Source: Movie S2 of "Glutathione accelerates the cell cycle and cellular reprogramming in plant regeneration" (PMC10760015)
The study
The authors follow cell-cycle phases in the Arabidopsis root meristem, during normal growth and after the root tip is cut or laser-ablated, and test what the cell cycle and the antioxidant glutathione do in regeneration.

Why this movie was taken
It shows the control condition, roots in homeostatic growth without ablation. Seedlings (7 days post germination) carry the three-colour PlaCCI reporter crossed to a WIP4 reporter (pWIP4:GFP, columella and quiescent centre); no separate colour is given for GFP. Cyan, CDT1a-CFP, marks G1; red, HTR13-mCherry, marks S phase (also early G2); yellow, CYCB1;1-YFP, marks late G2 to M. Panels a and b are two replicate roots, each with CDT1a-CFP alone on the left and the merge on the right. Light-sheet imaging, 10 min between frames. The printed clock runs from 00:00:00 to 13:10:00; the legend says days:hr:min, but the frame count fits hr:min:sec. Views are drift-corrected, and panel b is blank by the last frame. No scale is given.

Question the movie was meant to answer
In undisturbed roots, how do G1-marked cells behave over time, when do they leave G1, and where?

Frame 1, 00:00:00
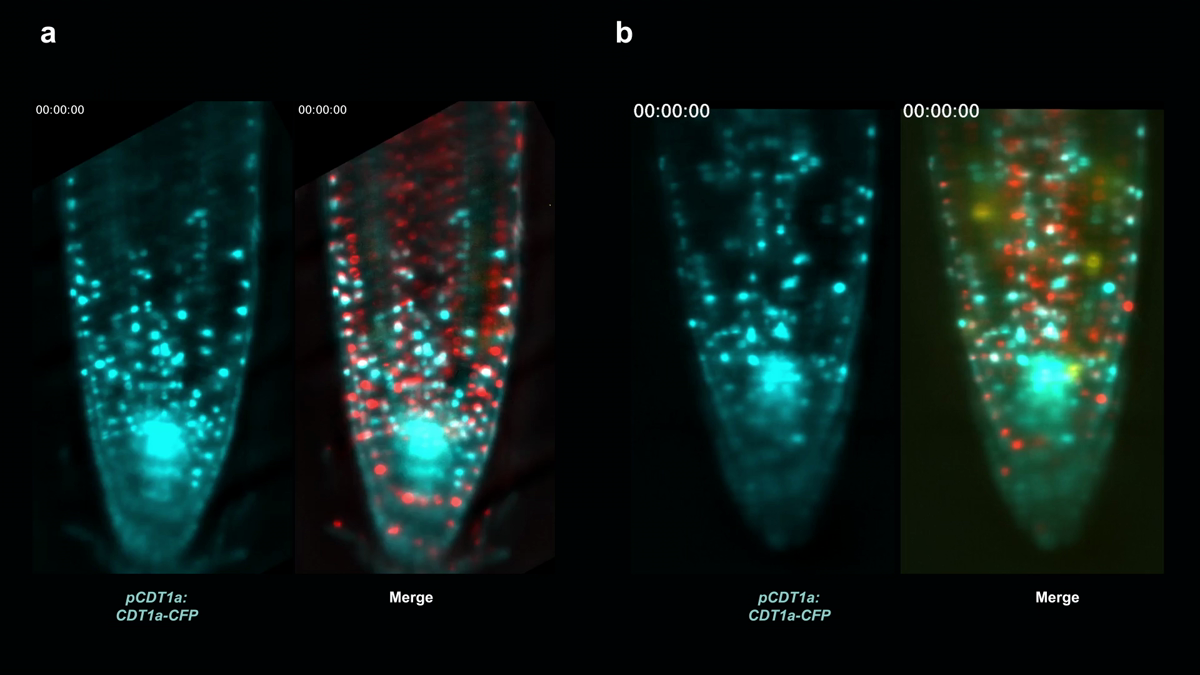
The Arabidopsis root meristem renews the growing root from stem cells around the rarely dividing quiescent centre (QC). Their daughters divide several more times within cell files leading shootward, then elongate; tipward, columella initials replenish the root cap. PlaCCI reads each cell's phase from protein turnover: CDT1a, which licenses replication origins, builds up in G1 and is degraded as S begins; the histone HTR13 is incorporated during S; and CYCB1;1 accumulates in late G2 and is destroyed during mitosis. With no wound, these roots should show how long G1 normally lasts and where it ends, the baseline for judging regeneration.

Both meristems are cycling asynchronously. CDT1a nuclei lie interspersed with HTR13 nuclei, even along the same file, so neighbours are not in step. CDT1a nuclei are densest just shootward of the QC region and continue up the outer files. Some nuclei appear positive for both markers, perhaps cells near the G1–S transition, or nuclei overlapping in depth. CYCB1;1 is sparse, clearest as a few patches in root b, as expected for a brief phase. The intense, diffuse signal around the QC and upper columella is probably largely WIP4-driven GFP leaking into the CFP channel, so it cannot be read as G1 alone. One time point cannot yet show G1 duration.

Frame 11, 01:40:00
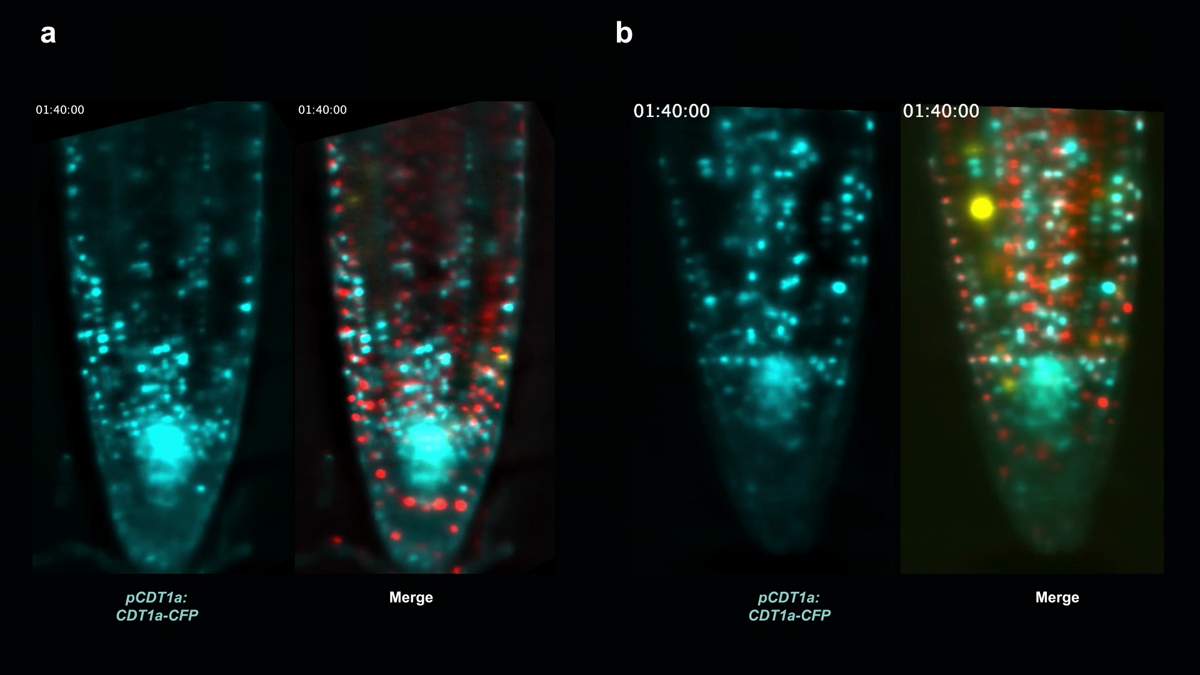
Cells are moving through phases one by one, each on its own schedule. In root b, one cell in the shootward part of the meristem builds up CYCB1;1 from a faint haze to an intense signal over the whole 100 min, as expected on approach to mitosis. A second, on the opposite flank, brightens until about 01:20 and has lost the signal by 01:40. This fits anaphase-promoting-complex destruction of CYCB1;1 at mitosis, although no daughter pair can be assigned to it.

G1 is just as uneven. In root b, a large CDT1a nucleus beside that second cell stays bright throughout, so G1 can outlast 100 min, while shootward of it a cluster gains CDT1a and probably is entering G1. In root a, one of two neighbouring CDT1a nuclei in an outer file fades after 01:20 while the other persists. That suggests replication licensing ending in one cell, though no matching HTR13 gain is clear. Root a's closely paired CDT1a nuclei at 01:40 could be new sisters, or a shift in imaged depth.

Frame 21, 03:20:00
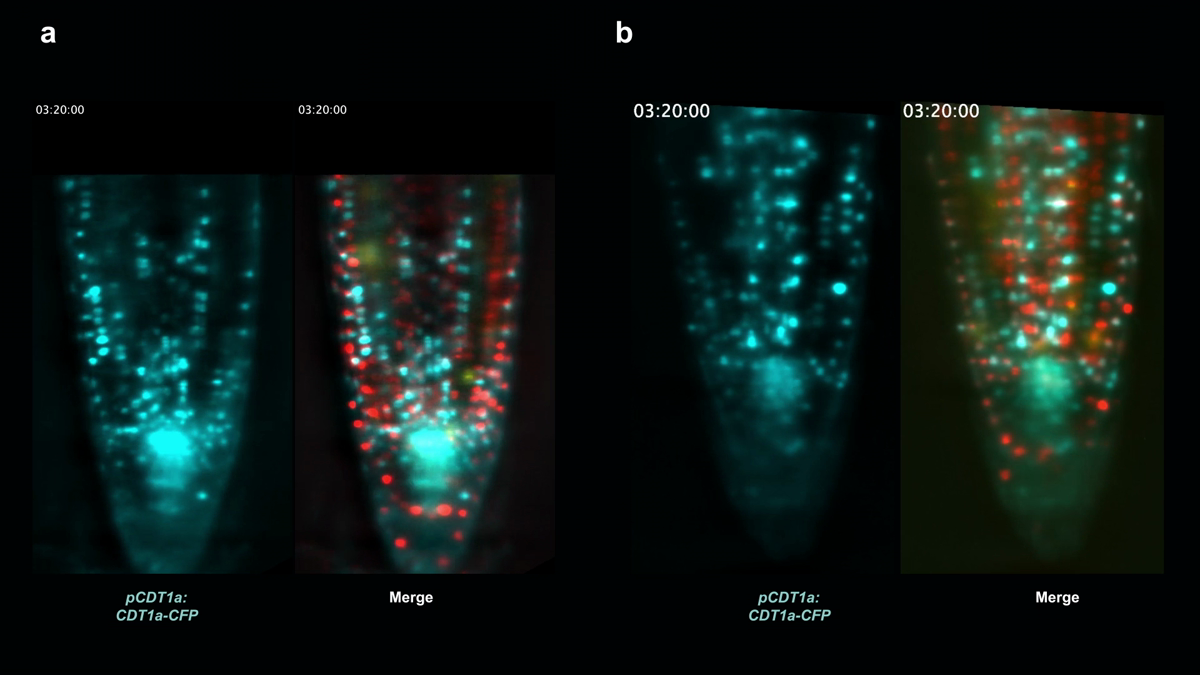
Cells approach mitosis gradually but clear CYCB1;1 abruptly. The root b cell that had been building up CYCB1;1 stays intense through 02:20, then has lost it by 02:30, so a build-up of more than two hours ends within one 10 min interval. Such a switch-like drop fits destruction by the anaphase-promoting complex during mitosis, though I cannot identify its daughters. On the opposite flank, just shootward of the QC level, a small group of cells gains CYCB1;1 from about 02:00, peaks at 02:50 and has fallen sharply by 03:00, with only a faint remainder at 03:20. A weaker pulse near the meristem base of root a also comes and goes, so divisions remain scattered.

G1 is much less uniform. Root b's large CDT1a nucleus is still bright, extending its G1 to at least 200 min, while the row of CDT1a nuclei bordering the QC region has thinned. Some of that row may have entered S, but the whole CFP channel is dimming slowly and no matching HTR13 gain can be assigned to them. Root a's view shifts repeatedly, so its newly prominent inner CDT1a files may reflect imaging depth rather than G1 entry.

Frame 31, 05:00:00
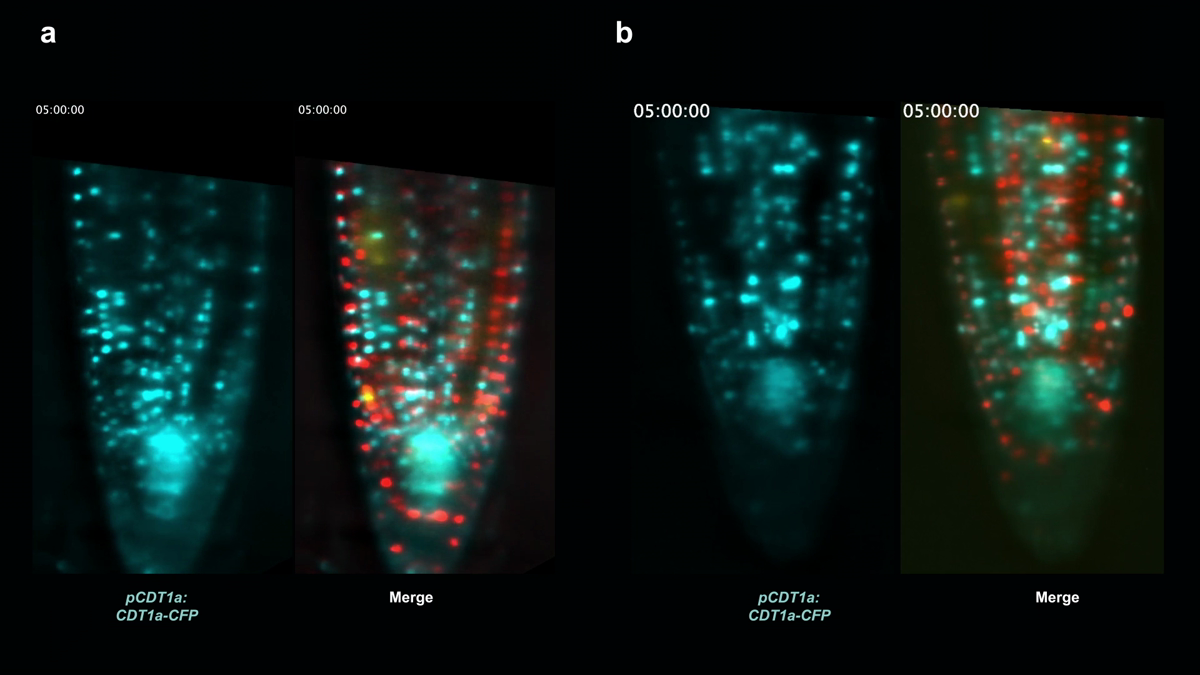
Root b's large CDT1a nucleus finally leaves G1, and does so suddenly. It stays intense through 04:00, begins to shrink at 04:10, is faint by 04:20 and gone by 04:30, while other CDT1a nuclei hold their signal. Its observed G1 therefore lasted at least 250 min. Long residence followed by loss within about 20 min suggests rapid CDT1a destruction at S onset, which in other systems prevents origins from being relicensed; in Arabidopsis, the licensing factor ORC1b is likewise degraded on S-phase entry [PMC9992703]. No HTR13 has appeared at its position by 05:00, so S entry remains inferred.

In root b, the flank just shootward of the QC level produces another CYCB1;1 pulse, strengthening from 03:50, strongest around 04:10–04:30 and largely cleared by 04:40. Bright, closely paired CDT1a nuclei now lie further inward and may be newborn G1 sisters, although no parent can be traced. In root a, a large HTR13 nucleus in the basal flank gains CYCB1;1 from about 04:40 and is strongly positive at 05:00, consistent with progression into late G2. Root a's suddenly doubled CDT1a files coincide with a view shift, so they are not evidence of synchronous G1 entry.

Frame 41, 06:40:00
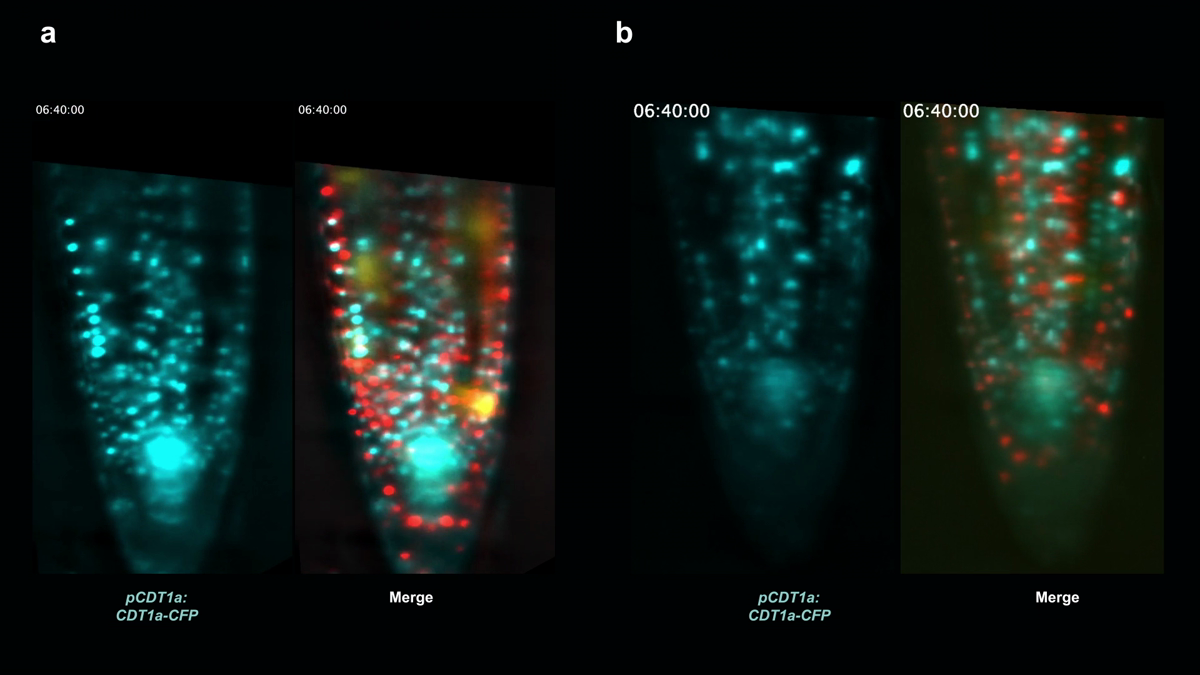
Root b's large former G1 cell is probably now replicating. At the position where CDT1a was lost, an HTR13 nucleus emerges faintly from about 05:10, is distinct by 06:10 and has nearly tripled its signal by 06:40, while nearby HTR13 nuclei do not brighten. If it is the same nucleus, this supports S entry, with HTR13 becoming visible roughly an hour after CDT1a loss.

Cells in root a's basal flanks are reaching mitosis at different times. The HTR13-rich cell that was strongly CYCB1;1-positive at 05:00 has lost it by 05:10, consistent with destruction during mitosis, although no daughters can be assigned. On the opposite flank, a cluster of HTR13 cells gains CYCB1;1 from about 05:30 and is intense by 06:40. This rise of more than an hour fits several neighbours gathering in late G2, perhaps loosely in step.

G1 cells are similarly out of step. In root a, a short outer-file stack of CDT1a nuclei persists throughout, suggesting G1 residence beyond 100 min. In root b, a group of overlapping CDT1a nuclei far shootward on the flank, positive for hours, brightens further by 06:40. The bright pairs near the QC fade, mostly after 05:20, but broader dimming could reflect imaging depth, so their identity as newborn sisters remains unconfirmed.

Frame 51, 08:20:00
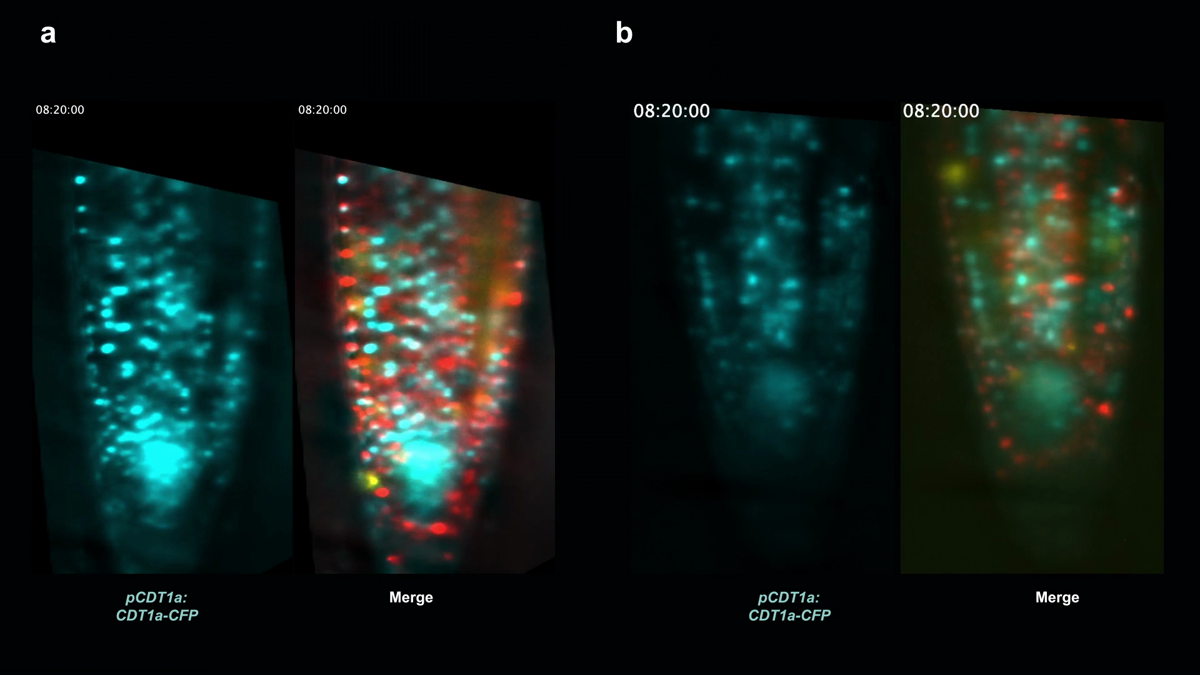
Neighbouring cells in root a can sit at different cycle stages even when they touch. The basal-flank cluster that was intense for CYCB1;1 at 06:40 has lost most of it by 07:00, leaving mainly HTR13 signal. This again fits rapid destruction around mitosis, perhaps loosely shared by several cells. On the opposite flank, outer-file cells beside the CDT1a stack gain CYCB1;1 from 07:00, peak near 07:30 and have largely faded by 08:20. Nearer the QC level, another cell turns strongly positive by 08:20. The CDT1a stack itself stays bright alongside this pulse. If these are the same nuclei, their G1 now exceeds about 200 min.

In root b, the far-shootward flank group leaves CDT1a between about 07:40 and 08:10. Neighbouring CDT1a nuclei persist and the QC region dims only slightly, so bleaching does not explain the loss and G1 exit is likely. The group had been CDT1a-positive since about 01:20, which suggests more than six hours in G1 if the nuclei are the same. No HTR13 has yet risen there. At the site of the large nucleus that lost CDT1a earlier, HTR13 keeps building through 08:10, as expected if that cell is replicating. A cell far shootward on the opposite flank gains CYCB1;1 from 07:50, consistent with late G2.

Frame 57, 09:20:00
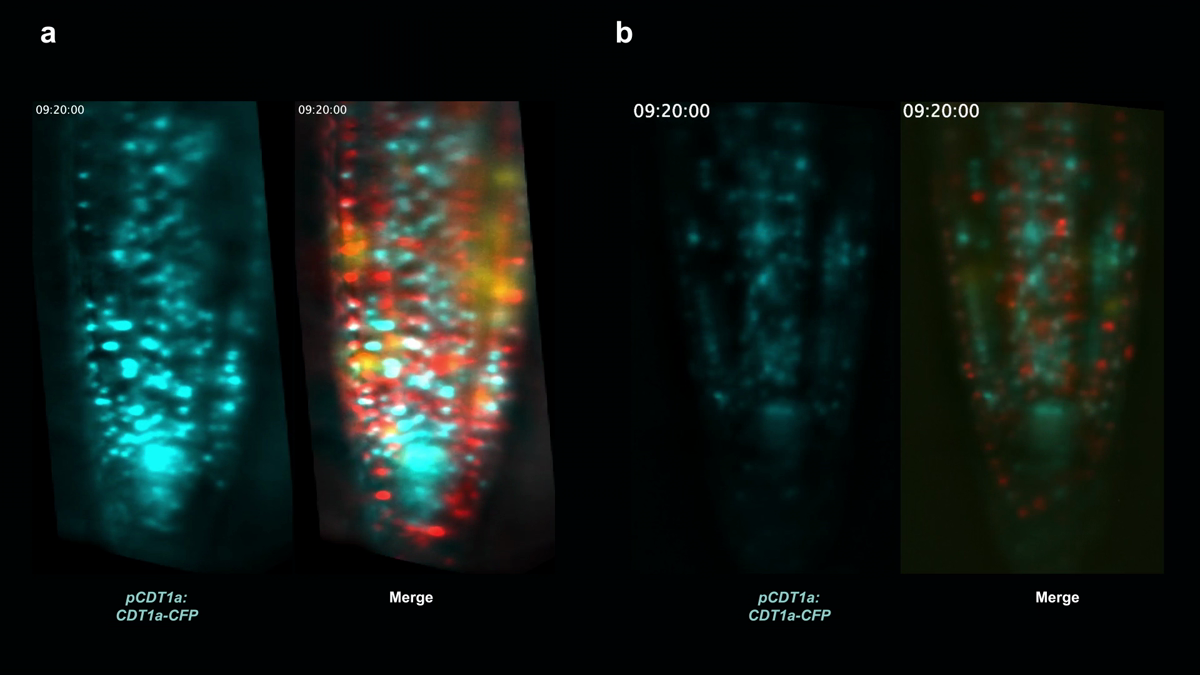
Several G1 cells on root a's CDT1a-stack flank lose CDT1a, one after another rather than all at once. The stack's most shootward nucleus goes between 08:30 and 08:50, and two nuclei below it shrink and fade around 09:00–09:10. Further shootward, a tight group of three dwindles from about 08:50 to a single dim spot by 09:20. The tight group became distinct only about 07:30, giving at least about 90 min of observed G1; the stack nuclei, if the same since about 05:00, were in G1 for at least 210 min. More basal stack nuclei stay bright, arguing against bleaching, though slow focal drift cannot be excluded. HTR13 builds up in adjacent nuclei but not clearly at the lost positions, so S entry remains inferred.

On the same flank, an HTR13-positive outer-file cell gains CYCB1;1 from about 09:00, consistent with passage into late G2, and a more basal cluster builds up CYCB1;1 from 08:40. Root a's cell near the QC level and root b's far-shootward cell have both cleared CYCB1;1 by 08:40. In root b, a cell bordering the QC region peaks at 08:40 and clears by 08:50, again fitting mitosis. HTR13 at the former large G1 nucleus stays high through 08:50, before root b's view jumps at 09:00 and fades.

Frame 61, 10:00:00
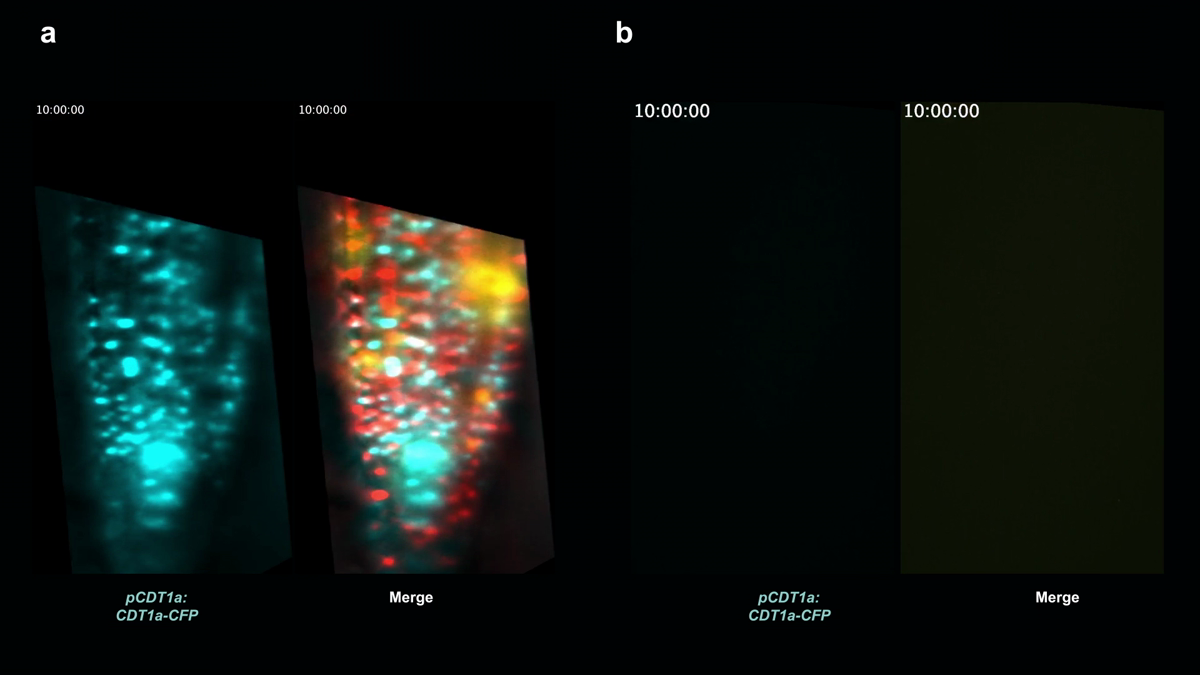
In root a, cells keep approaching mitosis on separate schedules. On the flank opposite the recent CDT1a losses, CYCB1;1 rises sharply at 09:40 around an HTR13-positive outer-file cell and is intense through 10:00. This fits late G2, but the signal is too diffuse to count cells. A smaller, more basal cell on that flank brightens by 10:00. Across the root, on the flank of the CDT1a losses, two other CYCB1;1-positive sites persist without clearing, so G2 exit is not shared.

Large CDT1a nuclei beside the more basal of these sites remain bright throughout, showing G1 and late G2 side by side. The two fading stack nuclei are nearly gone by 10:00, supporting their G1 exit, and HTR13 is now strong in the next file inward. Of the tight shootward group, however, one nucleus is bright again at its position at 10:00, so part of that group's loss was probably a change of imaged depth. A separate row of CDT1a nuclei on the opposite flank dims at 10:00, but the view shifts then, so exit is uncertain.

Root b loses CDT1a and HTR13 signal together, almost entirely by 09:40 and fully by 09:50. This is loss of imaging, not synchronous cycling; its record ends here.

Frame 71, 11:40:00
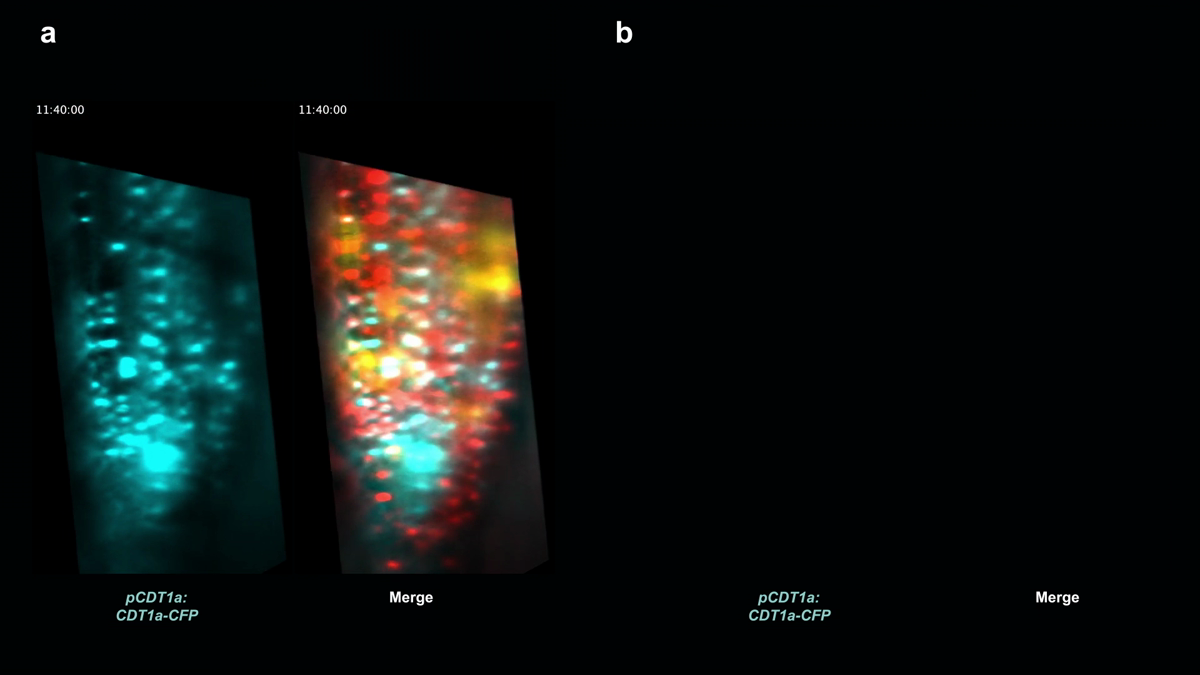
In root a, a single stack cell gives this root's clearest G1 exit. An elongated nucleus just inside the outer-file CDT1a stack is still bright at 10:40 and has lost most CDT1a by 10:50, while the stack nucleus next to it and the large CDT1a nucleus beside the basal CYCB1;1 cluster keep theirs. If it is the same nucleus seen since about 05:30, its G1 lasted at least five hours. No HTR13 gain is visible there by 11:10, so S entry is inferred.

One cell completes a CYCB1;1 pulse while others linger in late G2. The small basal cell on the opposite flank stays bright through 11:00 and has lost CYCB1;1 by 11:10, again fitting rapid destruction around mitosis. The basal cluster instead intensifies through 11:40 without clearing, and an inner-file cell shootward of it gains CYCB1;1 from about 10:50. The large CDT1a nucleus touching the cluster has spent at least 140 min in G1, if it is the same one seen at 09:20; its growing overlap with the other markers probably includes glow from its neighbours, so it does not show S entry.

The shootward CYCB1;1 patch persists but is smaller by 11:40. Its long duration suggests several cells passing through late G2 in turn, or slow cells. View shifts make the new outer-file CDT1a nuclei at 11:40 uncertain as G1 entries.

